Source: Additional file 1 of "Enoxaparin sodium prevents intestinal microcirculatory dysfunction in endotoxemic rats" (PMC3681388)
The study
The authors give anaesthetised male Wistar rats intravenous lipopolysaccharide (LPS) to induce endotoxemia, with or without the low-molecular-weight heparin enoxaparin, and examine the microcirculation of the terminal ileum (mucosa, muscle and Peyer's patch). A third group is sham operated.

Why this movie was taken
It is the mucosa example from the sham-operated group, which had the same surgery and intravenous dextrose but no LPS and no enoxaparin. A segment of terminal ileum was brought out through a midline incision and cut open opposite the mesentery to expose the mucosa. It is filmed live at 240 minutes with a sidestream dark-field video microscope: polarized green light is scattered by the tissue and absorbed by hemoglobin, so vessels containing red blood cells look dark on a paler background. No dye or label is described. Single greyscale view with black side borders. The paper says sequences of 10 s were stored; the frame interval of this file and the scale are not given.

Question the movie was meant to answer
Which small vessels are visible in the mucosa of a sham-operated rat, and what is the blood flow in them like (absent, intermittent, sluggish or continuous)?

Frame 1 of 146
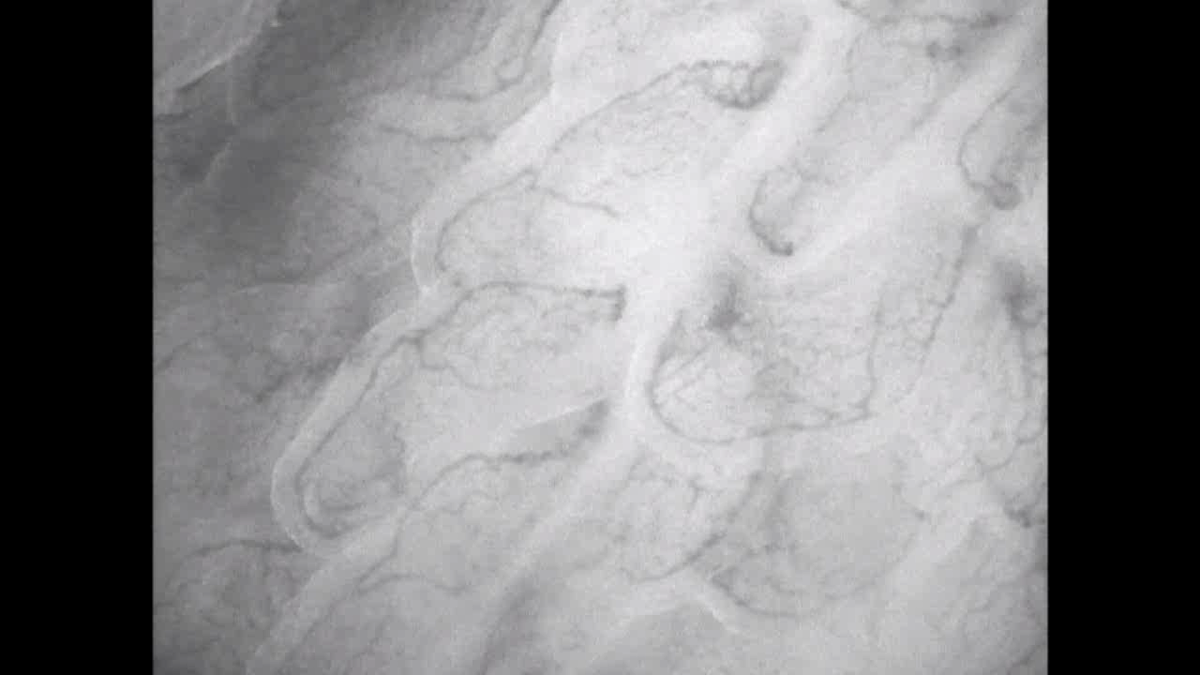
The tissue is the absorptive lining of the rat ileum, folded into flattened, leaf-like villi that lie over one another. Each villus wears a single layer of epithelium, which has no blood vessels and so probably forms the pale bands where it is seen edge-on along the folds. Beneath it, the lamina propria carries the microvessels, visible only because haemoglobin in their red cells absorbs the green light. In rodent villi generally, an arteriole runs toward the tip and feeds a dense subepithelial capillary net that drains into venules, supplying oxygen to the epithelium and carrying away absorbed nutrients. Endotoxin can disturb this supply through leukocyte adhesion, endothelial injury and microthrombi; this sham animal provides the baseline without LPS, though after the same anaesthesia and surgery.

At this moment the villi contain red cells: slender vessels arc just inside their margins, finer branches mesh across their faces, and a few tortuous tufts collect near villus edges, perhaps tip loops or vessels turning into depth. Fainter stretches may be deeper, out of focus or sparsely filled, so they need not be unperfused. Filling alone does not establish flow, since stagnant blood would also look dark; the movement of red cells in later frames must decide that.

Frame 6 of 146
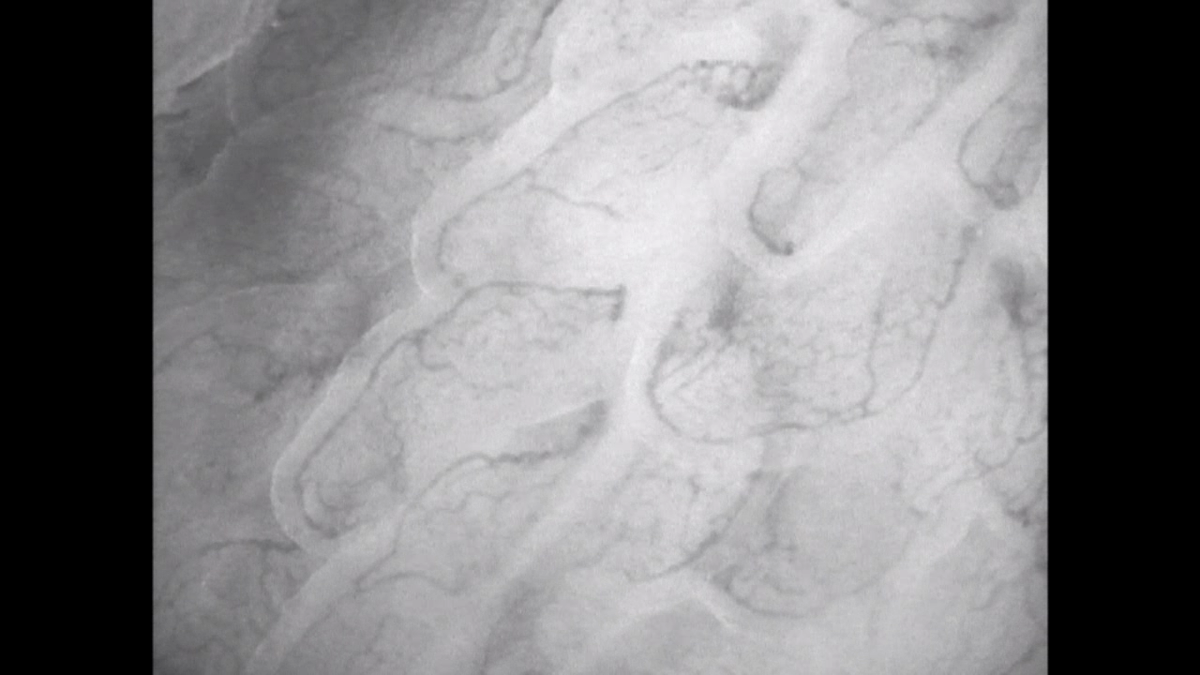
Blood is moving through the rounded central villus: a pale gap between red-cell columns, probably plasma, advances along the far marginal vessel over successive frames, away from the junction with a vessel that crosses the villus face. The vessel keeps its course while the gap moves, so neither stagnant blood nor a shift of the villus explains it. Only red cells absorb the light, so such gaps mark the passage of blood that would otherwise look like an unchanging column.

The other marginal vessels stay evenly dark, which does not argue against flow, because closely packed red cells moving quickly would blur into a uniform column. The capillaries on the villus faces and the tuft near one villus edge look grainier and less constant; single differences there are close to image noise. The folds barely shift, so muscle contraction is not visibly rearranging the villi. Over so few frames flow in one vessel is shown, but its regularity cannot be judged.

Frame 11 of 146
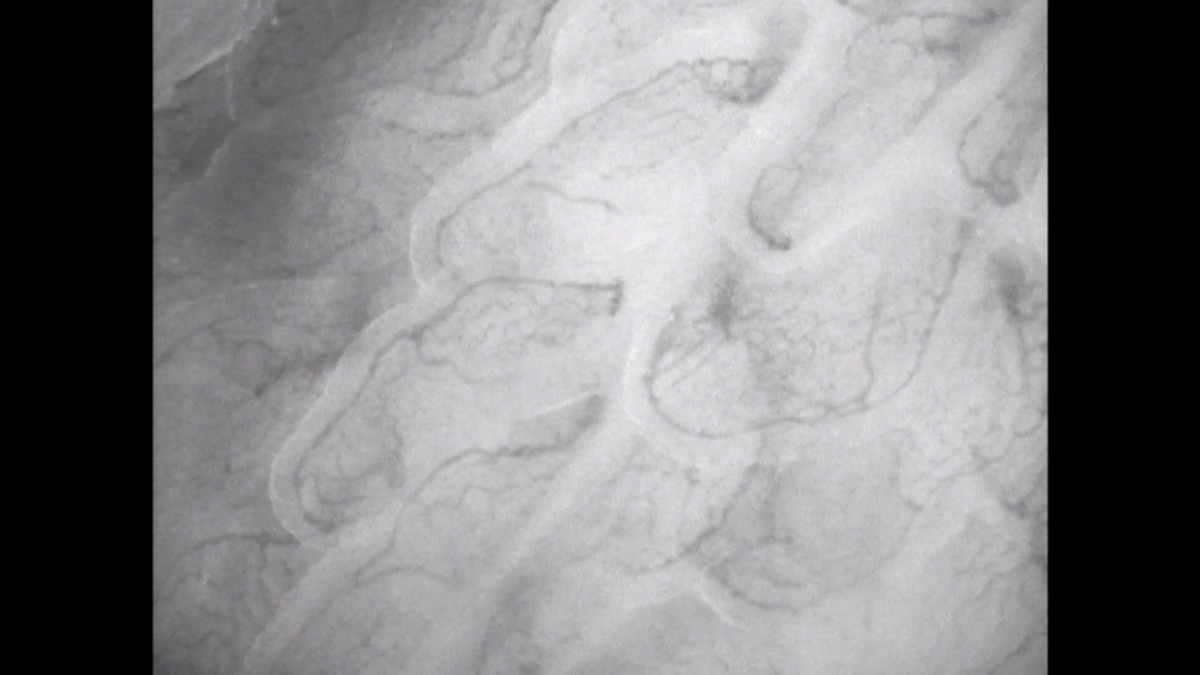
Blood drains across the face of the rounded villus: in the fine, nearly straight slanting capillaries, trains of red cells and plasma move from the near marginal vessel toward a blurred dark patch that stays with the villus. The cells travel somewhat more slowly than those in the marginal vessel that supplies them. Flow toward the patch makes it probably a collecting venule descending out of focus; a supplying arteriole would send blood outward instead. In the adult rat villi described elsewhere, a marginal vessel also feeds the capillary net, which merges into collecting veins (PMC11476829).

In the villus below, the marginal vessel changes from a fairly even column to a more broken, grainy one because pale gaps are passing along it, toward the rounded villus. They move more slowly than the blood in the rounded villus's own margin. No main marginal vessel empties for good, widens or closes, so the uneven filling reflects blood in transit and not obstruction. The villi also begin to slide slowly together, too little to hide any vessel.

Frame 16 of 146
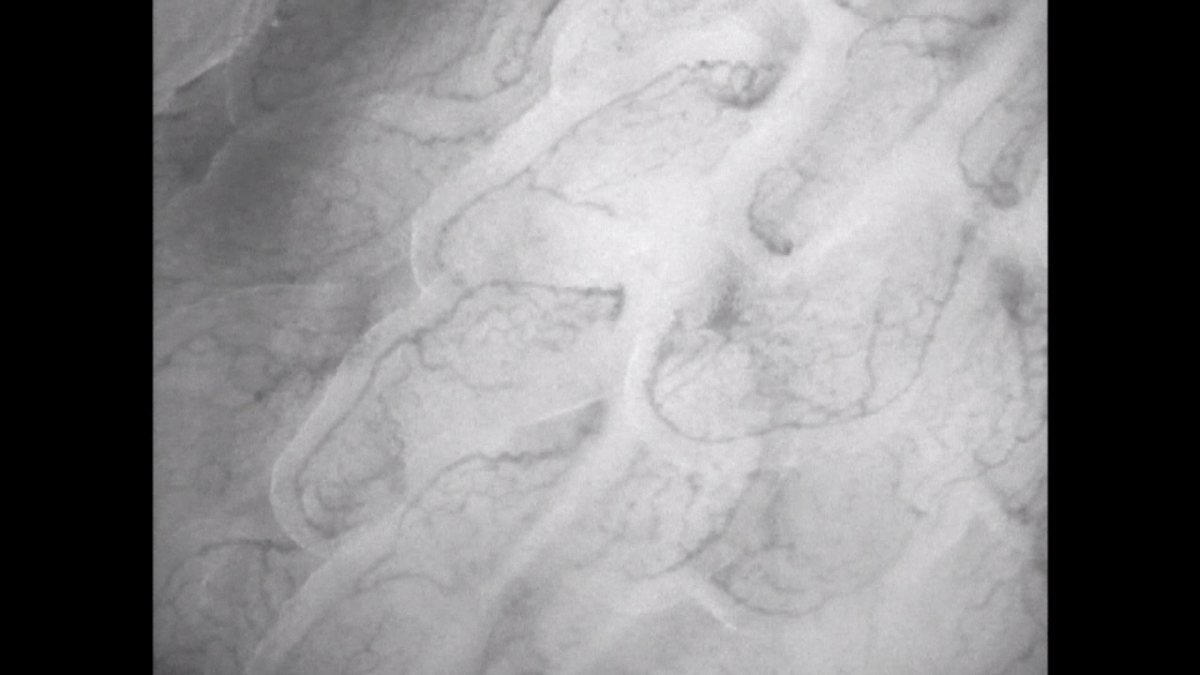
The mucosa completes a small rhythmic movement: the villi slide together for several frames, then snap back within a frame or two. A movement shared by all the villi suggests a push from outside the mucosa, such as a breath or a contraction of the gut wall, but one event cannot separate these. The vessels keep their course and calibre through it.

Blood keeps moving meanwhile. In the rounded villus, pale gaps travel along the near marginal vessel toward the dark patch, while the gap in the far marginal vessel still drifts the opposite way, now much more slowly. Opposite flow in two arms of one marginal vessel suggests that both are fed from between them. The slanting capillaries sharpen and fade partly because red cells and plasma pass along them, although the slide adds some focus change.

If the file holds one 10 s sequence at normal speed, these five steps last about a third of a second. Arteriolar vasomotion is usually slower than that, so stable calibre says little about vascular tone.

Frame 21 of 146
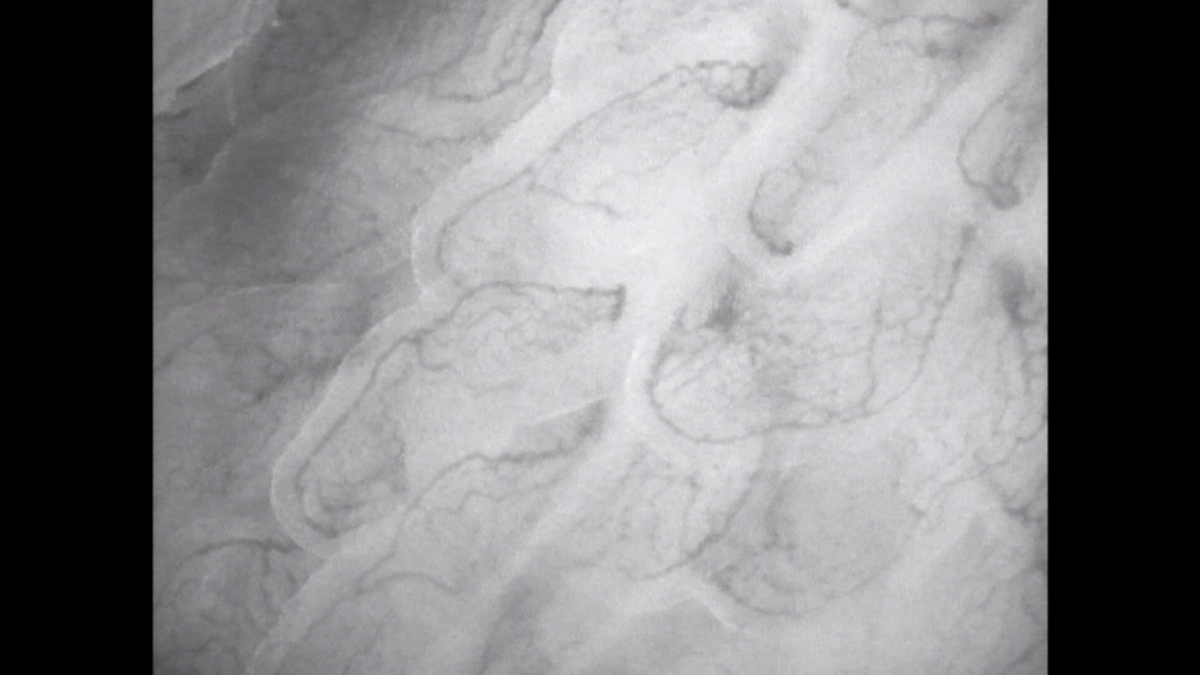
A capillary in the villus just below the rounded central one receives a denser train of red cells during this interval. At first its course is only scattered grains; a short dark segment lies at its bend, and over the last two frames the vessel shows as a nearly continuous angled line. The trains in this capillary move from the dark marginal vessel toward the bend, a slow passage next to the speed in the rounded villus's margin. Red cells arriving in a plasma-rich segment would produce this, and because neighbouring vessels keep their courses, a general focus shift explains it less well.

On the rounded villus, the far marginal vessel looks more beaded because pale gaps are still moving away along it, slowing markedly toward its far end. Blood slows in this way as side branches draw it off or the vessel bed widens. Capillary filling of this uneven kind occurs in normal networks; with blood moving the same way throughout, it does not indicate intermittent flow.

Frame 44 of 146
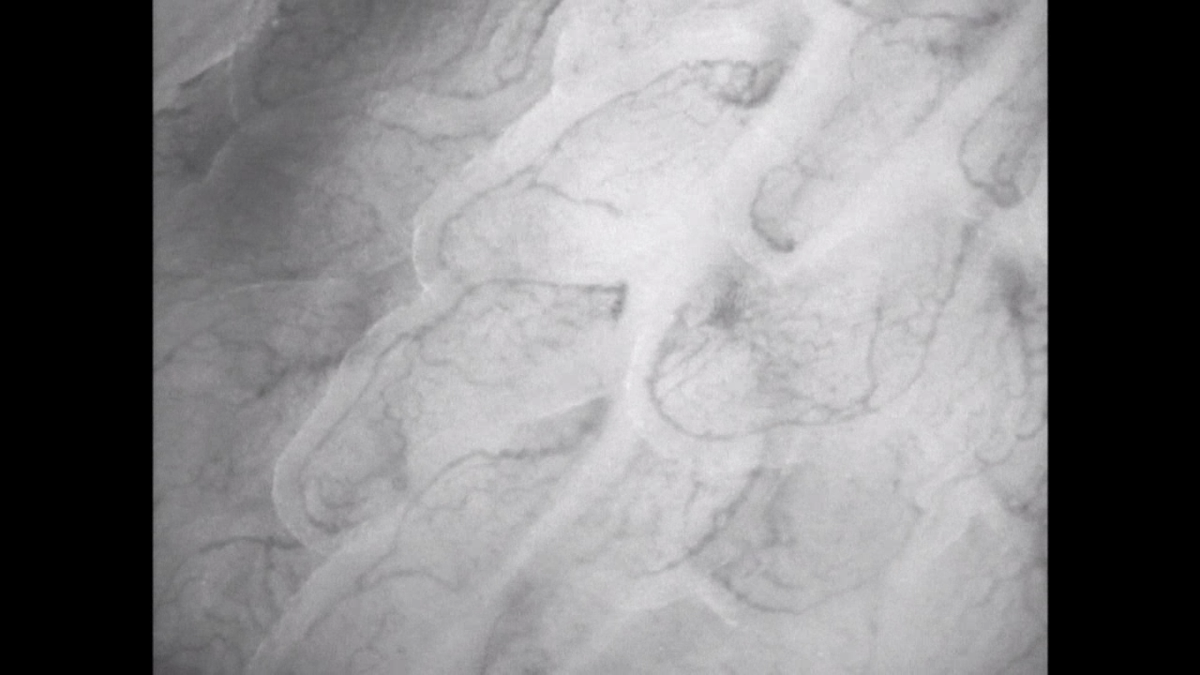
Two villi show how they are supplied. On the rounded villus, a vessel crossing the face carries a pale plasma gap rapidly down to the margin; there the gap divides and runs both ways along the marginal vessel. The crossing vessel is therefore probably the feeding arteriole, matching the pattern described in rats, where an arteriole splits into two vessels along the villus crest (PMC11476829).

In the left-hand villus, the short hooked branch off the marginal vessel flickers as its red-cell column breaks and refills. From about frame 36 the marginal vessel beyond it loses contrast, first near the branch and some five frames later close to the villus tip, while the epithelial border stays sharp. That sequence fits red-cell-poor blood entering and being carried toward the tip, not a change of focus. The vessel still holds red cells.

The whole mucosa again slides and snaps back near frame 32, about 19 frames after the last time, and between these slides it jerks slightly every four or so frames. The slow rhythm is probably breathing and the fast one perhaps the pulse. In the villus below, the angled capillary is broken again, a passing change in filling.

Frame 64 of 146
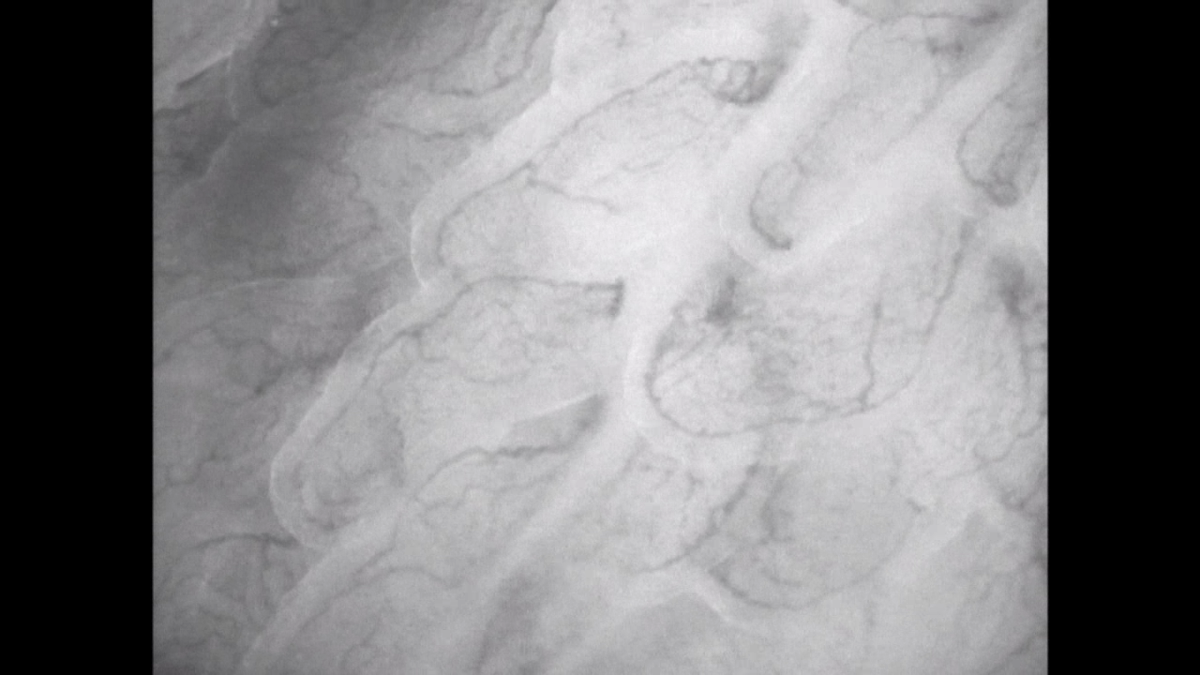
The left-hand villus is now supplied with red-cell-poor blood. The vessel loop at its tip is distinct at first and much fainter at the end, and the marginal vessel leading to it stays about a quarter less dark than earlier, while the epithelial border beside it remains equally sharp. Fewer red cells in the vessel explain this better than a tilt or a shutdown, because blood is clearly still moving: plasma gaps empty the short hooked branch near frames 53 and 60, reach the marginal vessel and run off in both directions, some toward the tip. The hooked branch is therefore this villus's feeder, probably an arteriole.

The rounded villus repeats the pattern. Near frame 59 a pale gap descends the vessel crossing its face, and by frame 62 it has split along both arms of the margin. Its slanting capillaries keep carrying cells toward the dark patch.

The mucosa slides and snaps back again near frame 51. If the file is one 10 s sequence, about 4 s have now passed without stopping or reversal in the vessels where flow can be followed.

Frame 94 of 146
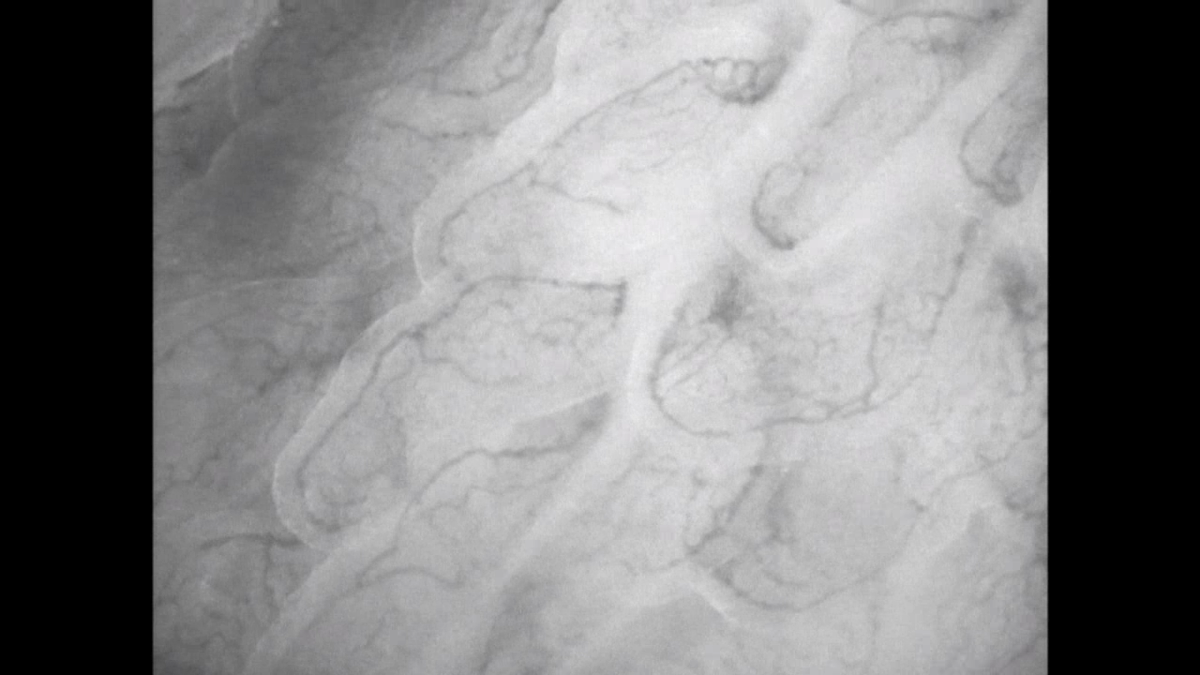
Red cells return to the left-hand villus. From about frame 86 its marginal vessel darkens again, first near the feeding branch and within a few frames farther along, and the tip loop is distinct once more on its old course. Recovery in the direction of flow supports a passing period of red-cell-poor supply, not capillary shutdown, and because blood kept flowing throughout it was not a stop in perfusion.

In the rounded villus another plasma gap enters by the face-crossing arteriole near frames 86–88 and divides. The two pieces run apart along the margin, so the breaks seen there at the end are gaps in transit. Flow is fastest in the feeder, slower along the margin and slowest in the capillaries draining to the dark patch.

Below it, the dark marginal vessel ends the interval beaded and its lower tail is lost as a pale gap enters it, moving slowly toward the rounded villus. The mucosa slides near frames 71 and 91, but such gaps move along the vessels, which tissue movement alone would not produce. Over roughly 6 s, if the file is one 10 s sequence, the followed vessels show continuous flow.

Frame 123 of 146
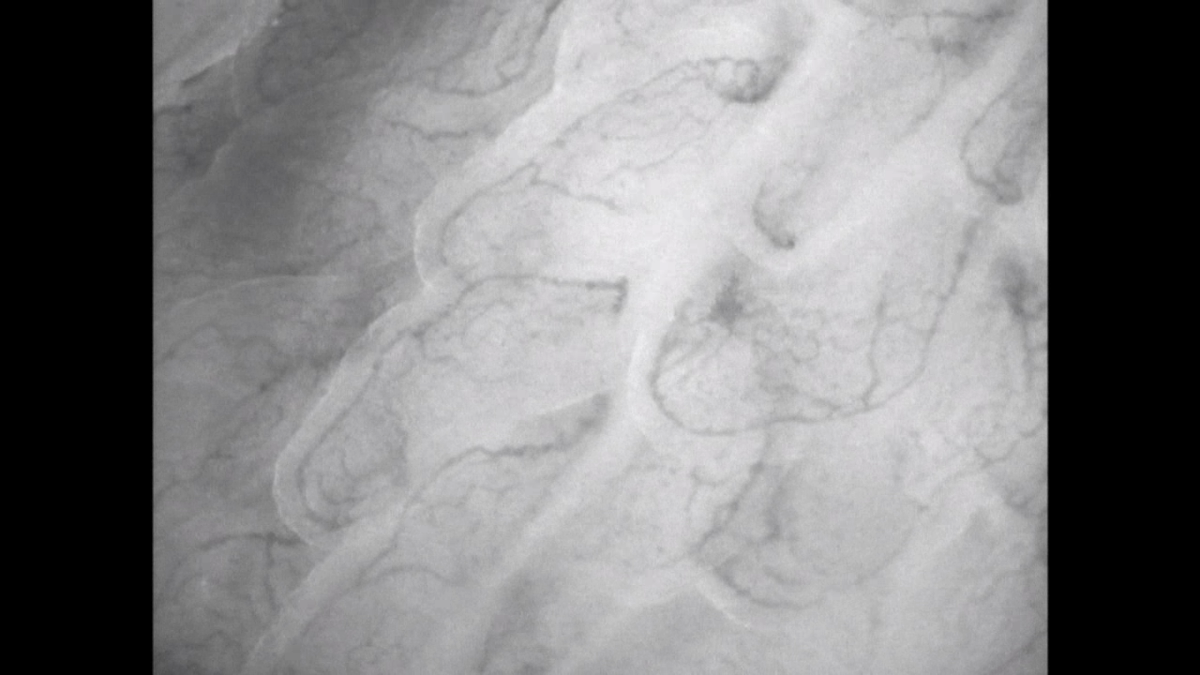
The rounded villus clears its plasma gap: the two pieces run out along opposite arms of the margin, slowing as they near the ends, and by frame 123 the vessel carries a smooth column of blood, including the far side that was broken before. Denser red-cell filling explains this, since the gap can be followed away, although the slanting capillaries have softened slightly. In the left-hand villus a new gap enters by the hooked feeder near frames 96–98 and passes into the marginal vessel.

Below the rounded villus, the neighbour's lower marginal tail refills once the first gap has moved on, then fades again as a second, longer gap enters from about frame 112. Both move in the same direction, so this is slow but continuing flow, not plugging or villus tilt. The cells here take several frames to cover a distance that those in the rounded villus's margin cross in one.

The hooked vessel of the villus above loses part of its upper arc; no gap can be followed there, so tissue movement could hide it without emptying it. The mucosa slides once more near frame 110.

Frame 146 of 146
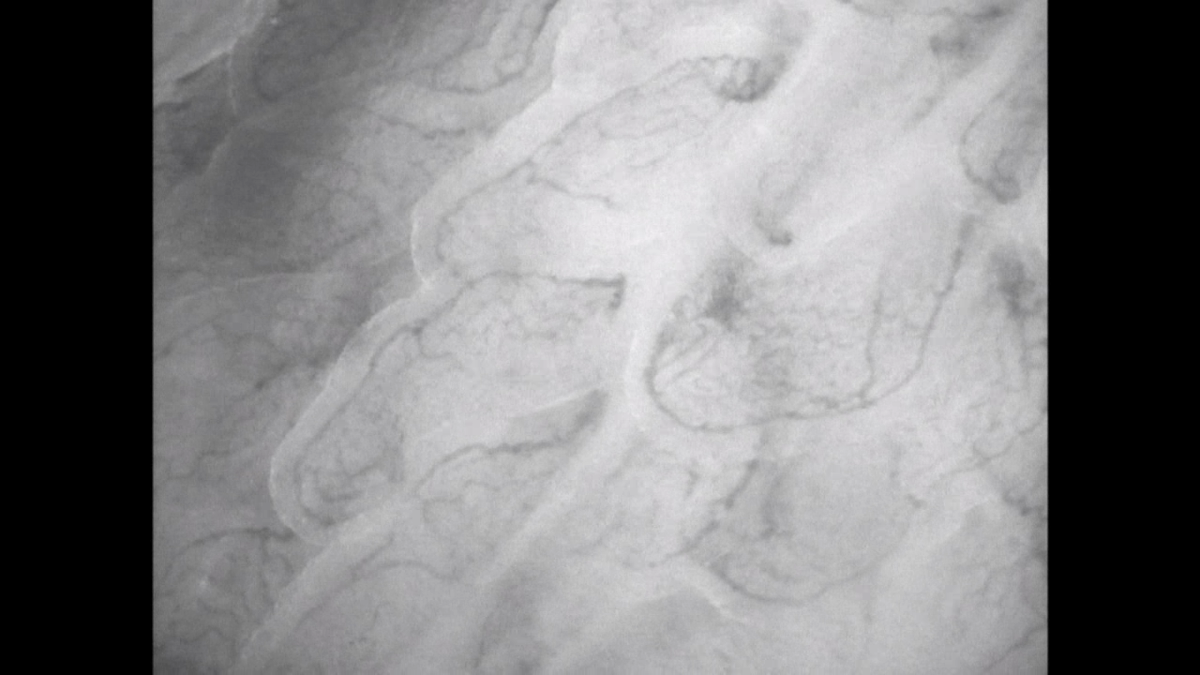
The villus below the rounded one ends the sequence with a long plasma gap moving slowly up its marginal vessel, toward the rounded villus, so that the vessel is plainly broken by the last frames. The dark column above the gap keeps moving ahead of it, so the break marks sparse red cells in flowing blood and not an obstruction. A fine arched branch nearby becomes traceable mid-interval and is faint again by the end; a passing train of red cells would explain it, but a slight tissue shift could too.

The rounded villus's margin stays densely filled, and its slanting capillaries still carry cells toward the dark patch, though rather more slowly than before. Near frames 134–135 another gap passes through the left-hand villus's hooked feeder into its marginal vessel. The mucosa slides and snaps back near frame 131.

The sham mucosa therefore shows continuous flow in one direction, without a visible stop, in each vessel where it can be followed. Speed differs widely: fast in feeding arterioles, moderate along the margins, slow in capillaries and in the villus below. Vessels with uniformly dark columns, and the dim villi at the edges, cannot be classified.

